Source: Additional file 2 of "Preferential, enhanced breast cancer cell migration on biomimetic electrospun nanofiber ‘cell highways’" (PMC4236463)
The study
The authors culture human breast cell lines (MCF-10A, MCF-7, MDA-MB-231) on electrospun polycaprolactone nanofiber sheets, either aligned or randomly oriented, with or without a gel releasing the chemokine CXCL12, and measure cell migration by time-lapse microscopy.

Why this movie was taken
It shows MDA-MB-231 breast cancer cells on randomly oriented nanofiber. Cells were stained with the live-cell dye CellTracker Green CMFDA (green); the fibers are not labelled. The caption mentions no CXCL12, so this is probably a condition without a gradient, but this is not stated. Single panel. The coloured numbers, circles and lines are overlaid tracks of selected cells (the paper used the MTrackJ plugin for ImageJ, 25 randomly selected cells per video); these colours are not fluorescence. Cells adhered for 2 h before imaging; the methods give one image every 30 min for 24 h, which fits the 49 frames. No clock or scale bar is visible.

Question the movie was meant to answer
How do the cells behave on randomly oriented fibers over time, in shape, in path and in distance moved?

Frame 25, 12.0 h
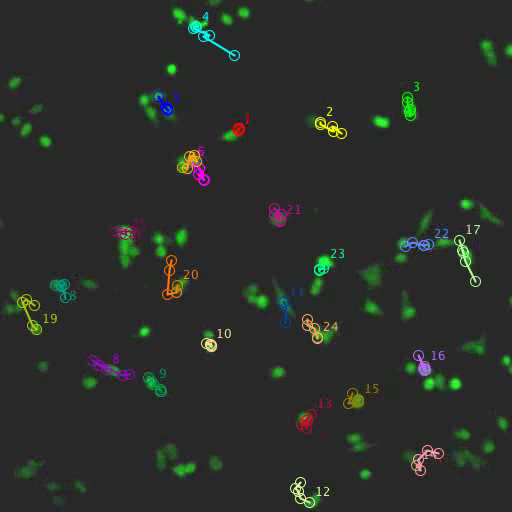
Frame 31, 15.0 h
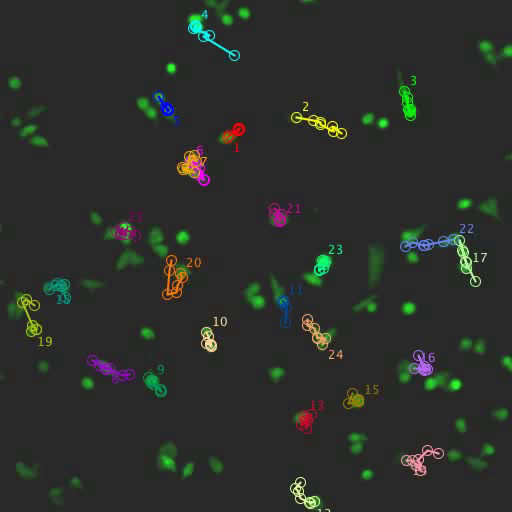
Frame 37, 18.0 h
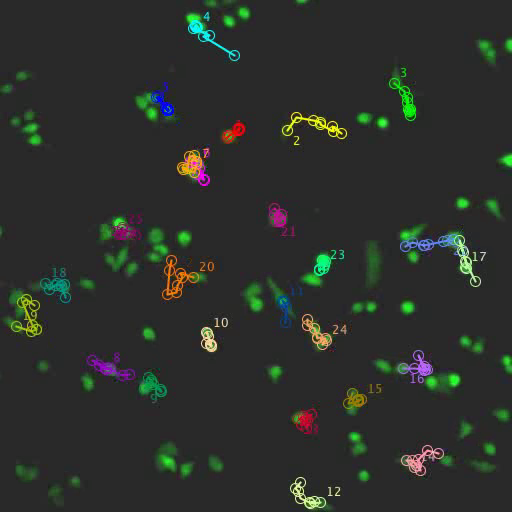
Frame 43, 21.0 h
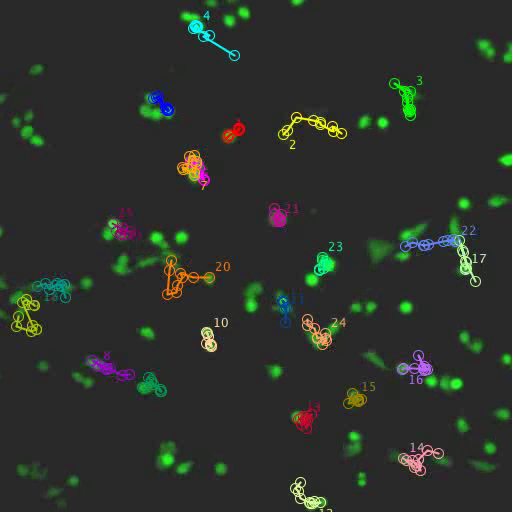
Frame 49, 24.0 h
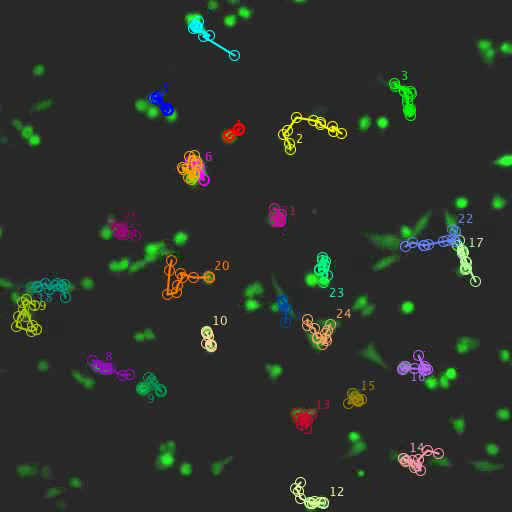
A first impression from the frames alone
A polarized cell rounds up and stays a bright sphere in place for over 9 h without dividing or respreading. Seen: until about 14 h this cell is tapered, with a changing extension. By 14.5-15 h it is a bright sphere, and it is still round at nearly the same spot at 24 h while its neighbours keep remodelling. The earlier notes record the rounding but not how long it lasts. Established: MDA-MB-231 mitotic rounding normally lasts on the order of an hour. Inference: this is not a normal division. It may be mitotic arrest, a dying cell that keeps its dye, or a stable rounded, weakly adherent state into which a mesenchymal cell can collapse on a crossing-fiber mat. The retained dye argues against early membrane rupture.

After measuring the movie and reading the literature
A cancer cell rounds up and stays round
One breast cancer cell on a random fibre mat pulled in its extension at about 14.5 h and stayed a smooth, still ball until filming ended at 24 h; a few other cells in the movie also stay round for 9 h or more, and whether such cells are resting, dying or stuck in division cannot be told.

What cannot be tested comes first: this movie has one cytoplasmic dye, a 30 min interval and cells about 11 px wide. No DNA marker, death dye or fibre label exists, so the cause of the rounding is untested.

The shape change itself is real. An untracked MDA-MB-231 cell on the random mat carries a changing extension until 14 h, rounds at 14.5 h and is a smooth ball in 20 of 20 later frames, aspect ratio 1.01-1.12. From 15 to 24 h it moves a net 1.5 px, without stage drift. No division, respreading or breakage is seen. The video is compressed, but the cell is round in separate keyframes. It had been nearly round once before, at 8-9.5 h, and then re-extended.

A normal division is very unlikely: a neighbour rounds for two frames and is then two cells. The target's dye share and size stay near constant, with a small dip at frames 32-34 and some saturation later. The late brightening is movie-wide.

How unusual is this? An automatic count finds 9 of 83 long chains on random fibre round for at least 9 h, including the target, and 5 of 61 on aligned fibre, which are really 4 cells. Most were already compact or came from touching or dividing pairs. A clear change from elongated to long-round was seen in 2 of 9 on random and 1 of 4 on aligned. So staying round is ordinary here, and the full change is less common but not unique or limited to random mats.

The fates speak against a simple healthy-rest reading. Of the 9 random-mat cells, none clearly respread after at least 9 h, one faded and vanished, and one split into two small bodies; an aligned cell also vanished. Two cells did respread, but after only about 1.5-4 h of rounding. I therefore put a viable weakly spread interphase cell at 45-50%, slow death or detachment at 30%, and mitotic arrest at 15%. These are judgements, not measurements.

The source paper already reports a mixture of spherical and elongated cells on random fibre and links spherical shape to crossings (Figure 1e). Its distance and velocity data do not report rounding times. Non-mitotic rounding after loss of adhesion is known in HeLa, and stationary and round MDA-MB-231 cells are described elsewhere. What remains new is the timing in a few cells: a small case of a known kind.

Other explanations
1. Slow death or detachment with intact membrane, about 30%. Untested (no death dye). For: 171,68 was round for 34 frames, lost dye share (about 155 to 77) and vanished at frame 36; 364,474 was round at frames 14-38, then became two small bodies, and only one remains in view at the end; the aligned cell at 170,417 vanished after frame 37. Against: the target shows no steady loss of dye or size and no fragmentation.
2. Mitotic arrest or very long mitosis, about 15%. Untested (no DNA label). For: smooth still sphere; the split at 364,474 could be a late division. Against: no drug described; a neighbour rounds at frames 26-27 and is two cells by 28, so one division here took about 1 h (n = 1).
3. Normal division missed between frames: below 2%; no second cell.
4. Another cell replacing it, or compression artefact: below 3%; continuous track, round in separate keyframes, no drift.
5. Rounding caused by fibre crossings: untested, fibres not labelled. Round cells on aligned fibre argue against its being specific to random mats, but aligned mats may contain some crossings.

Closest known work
Nearest: PMC4236463 (source; opened): same cells and mats, spherical cells reported in stills and linked to fibre crossings. What is left as new is only the timing in 2 of 9 cells: an elongated cell becoming round for at least 9 h.
- PMC10165398 (opened): interphase HeLa cells actively round after partial loss of adhesion, without mitosis, and can respread. Differs: enzyme-induced within minutes on collagen-coated glass.
- PMC8833404 (opened): MDA-MB-231 show a mix of shapes; 60-75% migrate in 12 h recordings and stationary cells include small round ones with a lamellipodium. Differs: fibronectin-coated dishes, and that round type is described as highly motile.
- PMC13345270 (opened): MDA-MB-231 in collagen include cells that stay 'round' (AR below 3.5, a loose cut-off) throughout the experiment.
- PMC5650293 (opened): control mitosis about 60 min, longer under a Wee1 inhibitor; timings in HeLa.
- PMC11699613 (opened): MDA-MB-231 on random and aligned electrospun mats; passages read give no round-state duration.
- PMC5809563 (opened): glioblastoma on nanofibre networks; keyword search found nothing on rounding.
- PMC11327030 (not opened): title reports a mesenchymal-amoeboid transition in MDA-MB-231 in 3D culture.

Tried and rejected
- Brightening after rounding as condensation: rejected, the whole movie brightens from frame 36.
- Fixed-threshold comparison of random and aligned movies: rejected because background and saturation jump in the aligned movies; replaced by per-object half-maximum, which is still rough.
- Long rounding as special to random mats: not supported, aligned examples seen.
- My earlier view that many cells make the same change: narrowed. Most long-round cells were already compact when first followed, or came from a touching or dividing pair.
- Higher probability for a healthy resting state: lowered after the fate count in a check.
- Explant movie as control: single cells not resolved.

